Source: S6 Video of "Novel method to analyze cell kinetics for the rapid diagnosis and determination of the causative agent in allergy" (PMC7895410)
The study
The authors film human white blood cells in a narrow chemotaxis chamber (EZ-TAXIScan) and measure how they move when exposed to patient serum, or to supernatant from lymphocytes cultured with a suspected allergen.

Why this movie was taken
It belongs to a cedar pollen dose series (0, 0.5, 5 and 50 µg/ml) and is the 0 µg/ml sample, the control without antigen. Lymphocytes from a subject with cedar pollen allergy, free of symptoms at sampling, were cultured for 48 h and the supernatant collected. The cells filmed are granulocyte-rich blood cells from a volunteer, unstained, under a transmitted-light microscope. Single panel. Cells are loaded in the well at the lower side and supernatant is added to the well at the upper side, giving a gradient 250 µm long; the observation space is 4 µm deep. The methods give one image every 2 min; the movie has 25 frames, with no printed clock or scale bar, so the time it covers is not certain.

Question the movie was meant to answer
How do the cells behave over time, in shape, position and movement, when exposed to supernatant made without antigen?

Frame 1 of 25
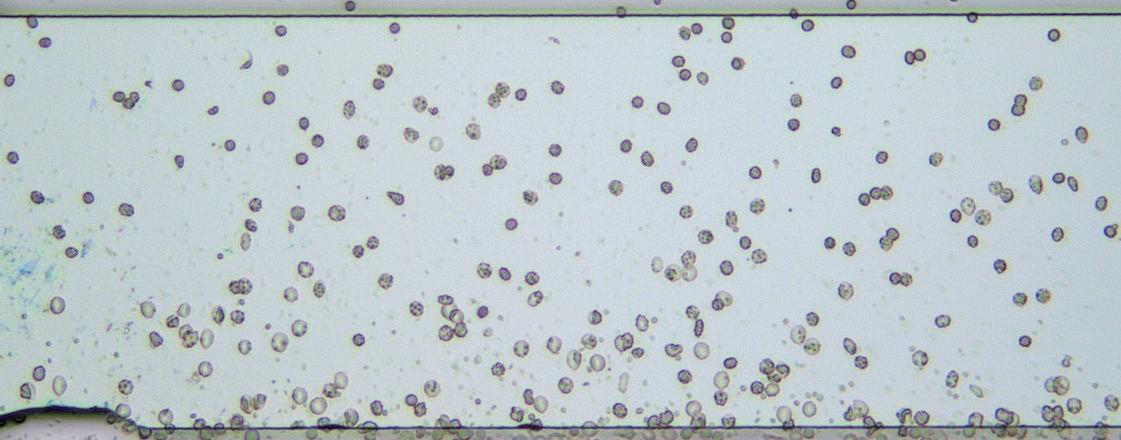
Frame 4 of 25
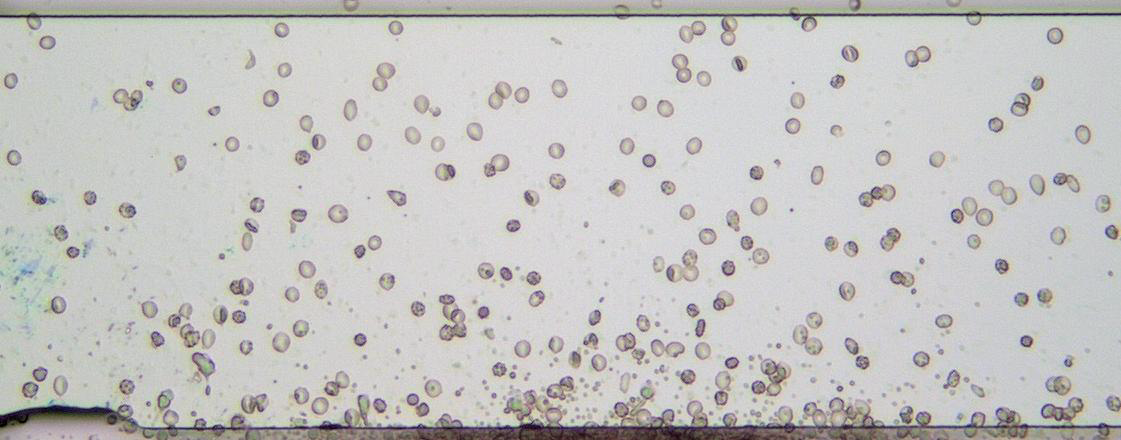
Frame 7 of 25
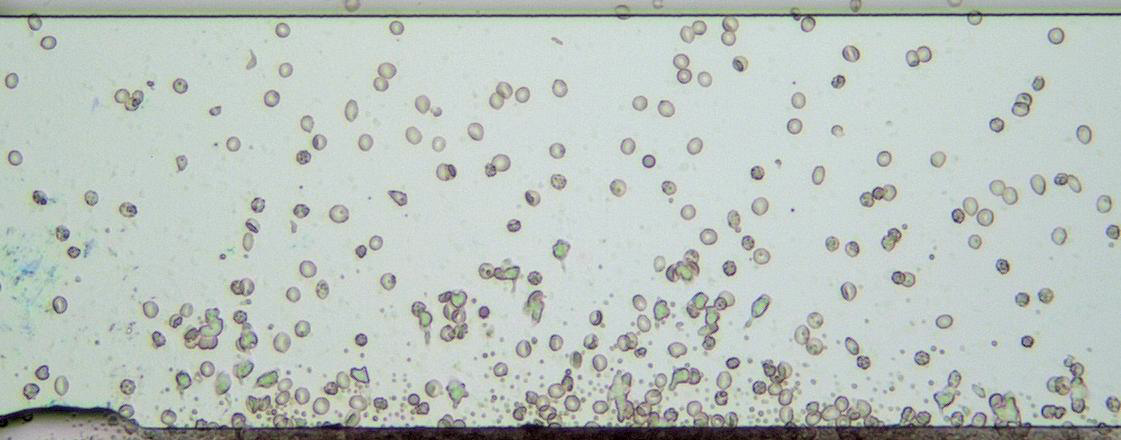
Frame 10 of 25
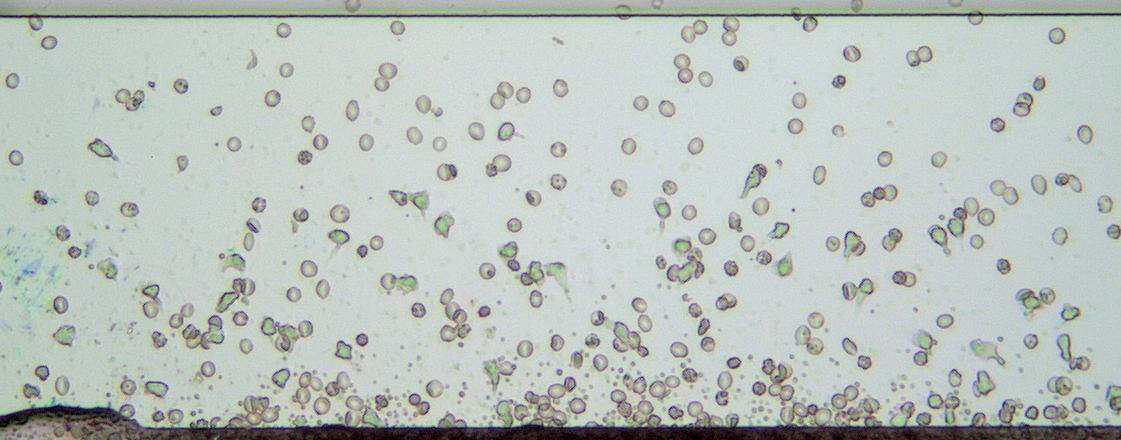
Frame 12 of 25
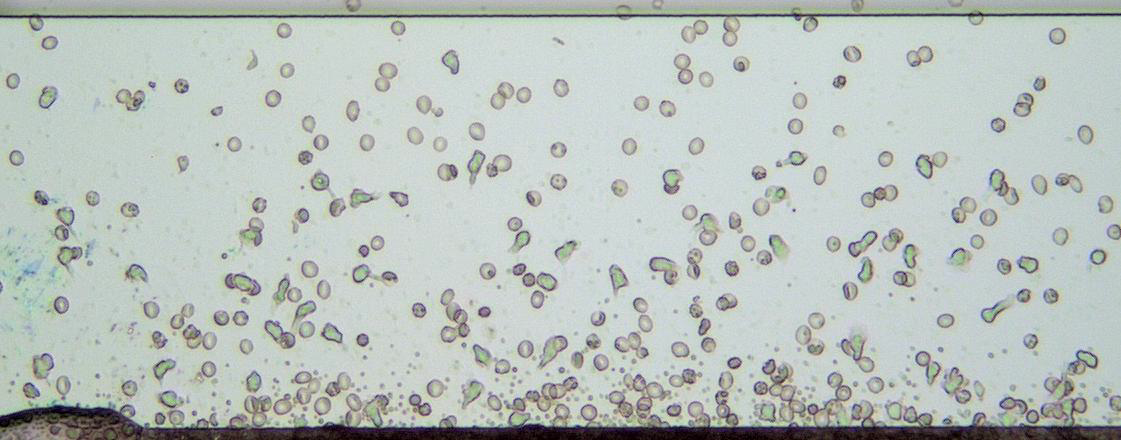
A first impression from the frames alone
Red-cell smoothing sweeps from the supernatant side and may act as a built-in, dye-free gradient reporter. Seen: most spotted, bumpy cells nearest the supernatant well become smooth discs by frames 2-3, while many nearer the loading well stay spotted for several more frames, and cell positions barely change. Established: albumin and other plasma proteins can reverse crenation. Small solutes diffuse across 250 µm in about a minute, whereas proteins take several minutes. Inference: a graded change lasting minutes (if frames are 2 min apart) fits a spreading protein-sized solute better than pH or osmolarity alone, although slow red-cell relaxation could add delay. If so, each red cell records when the supernatant reached it, just before leukocytes emerge.

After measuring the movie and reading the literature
Red cells smooth out from supernatant side
In this one control movie, 50 of 94 bumpy red cells became smooth discs by the fourth frame, mostly on the supernatant side, but none of five other movies showed the same front, so it is a one-sample effect of unknown cause and not a proven built-in gradient reporter.

What would settle the claim is absent: a tracer, a no-addition control, matched or protein-depleted supernatant, and faster imaging. The one test available, repetition in sister movies, went against a general reporter: 0 of 5 show the front.

Within S6 the change is real. At frame 1 most red cells are dark and bumpy. By frame 4, 50 of 94 were smooth: 25 of 28 at 50-100 µm from the supernatant wall, 14 of 23 at 100-150 µm, 3 of 18 at 150-200 µm. Among smoothed cells, depth and event time correlate (Spearman 0.61, n = 64). Focus and vertical position are steady, and smooth and bumpy cells lie side by side.

"Sweep" needs qualifying. The half-smoothed depth moves from 80 µm at frame 2 to 130 µm at frame 4, then slows to about 197 µm at frame 20. The 0-50 µm band does not lead (8 of 12). Cells near the supernatant start darker and smaller, which makes a darkness score more sensitive there. Some cells re-crenate late.

A solute from the supernatant well is the best inference; its identity is untested. Simple diffusion fits favour slow spread, protein-sized or slower, and small solutes fit worse even with a uniform lag. But dose-dependent lag was not modelled, and addition time and frame interval are uncertain. Albumin reverses echinocytes; pH changes make them; osmolarity remains open.

The other movies: S7 has 0 of 73 cells smoothing by frame 10 and S8 2 of 80, though leukocytes migrate. S9 has 9 of 60, tending the opposite way in depth, and its top cells darken. S1 has 22 of 80 without time order. If serum protein alone sufficed, S7-S9 should smooth. They may have been filmed later after addition, but their upper cells are still bumpy. The S6 sample or cell medium may have differed; the use of HBSS in negative controls is a lead only.

In S10 red cells vanish in place from the supernatant side: 40 of 49 in the top 100 µm by frame 5, against 0 of 44 in S6. Some leave pale remnants, consistent with lysis, which is not proven. Its leukocytes later look rounded, by eye. The paper's text has no match for red cells or hemolysis, though the Fig 4A start still for that condition is nearly empty above. That low migration there partly reflects a damaging sample is untested.

Echinocyte reversal is known; what is left is its spatial order across a chemotaxis chamber, in one movie.

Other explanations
(1) Small solute (osmolarity or pH) with slow, dose-dependent red-cell relaxation, about 40%. For: outline 31% larger, unlike neighbours, slowing as in a settled gradient meeting cell thresholds, partial late return. Against: worse fits at high D with or without a uniform lag. Untested: dose-dependent lag; osmolarity and pH were not reported in the passages read.
(2) Protein (albumin/serum) reversing crenation, about 40%. For: an albumin wash lowers echinocytes; better fits at low D. Against: S7-S9 supernatants should also carry serum protein, yet 0/73, 2/80 and 9/60 cells smooth by frame 10; late return.
(3) Bulk flow at sample addition, about 10%. Cells hardly move, but brief or slow flow before frame 2 is not excluded.
(4) Spontaneous recovery set by the starting shape gradient, about 8%. Cells at 50-100 µm and 150-200 µm behave very differently (25/28 vs 3/18 by frame 4), but their starting darkness was not matched (0.42 vs 0.35), so this is only partly excluded.
(5) Focus or display artefact, under 2%.

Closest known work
Nearest opened: PMC12651043 (passages): a 1% albumin wash lowers echinocyte numbers in minocycline-treated red cells. Same: echinocyte reversal by a bathing solution. Different: bulk wash, electron microscopy, no spatial front. PMC11545479 (passages): taking pH from 7.4 to 6.4 or 8.4 raises echinocytes over 30 min to 7 h; shows pH is a live rival; no gradient. Not opened: Reinhart et al. 2015 (seen only as a reference in PMC12651043) and PMC9630475 (EZ-TAXIScan neutrophil videos; abstract only). What is left as new: one movie in which the reversal is ordered in space across a chemotaxis gradient. Seven searches found no report of this, but they cover only titles and abstracts of open papers, so absence is weak evidence.

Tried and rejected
Interior texture (SD) was insensitive, probably because the dark rim dominates it; darkness plus area found the visible change. Focus, drift and repeated frames rejected. Integrated darkness fell to 0.75, but spicule scatter makes it unfit as a haemoglobin measure, so no volume or lysis claim for S6. S10 losses after frame 5 overlap arriving leukocytes, so only the upper early part is used; pale remnants were seen but not counted. Front fitting as proof of molecular size rejected. Frame interval and time of sample addition were not recovered; leukocyte emergence relative to the front was seen in stills, not measured.

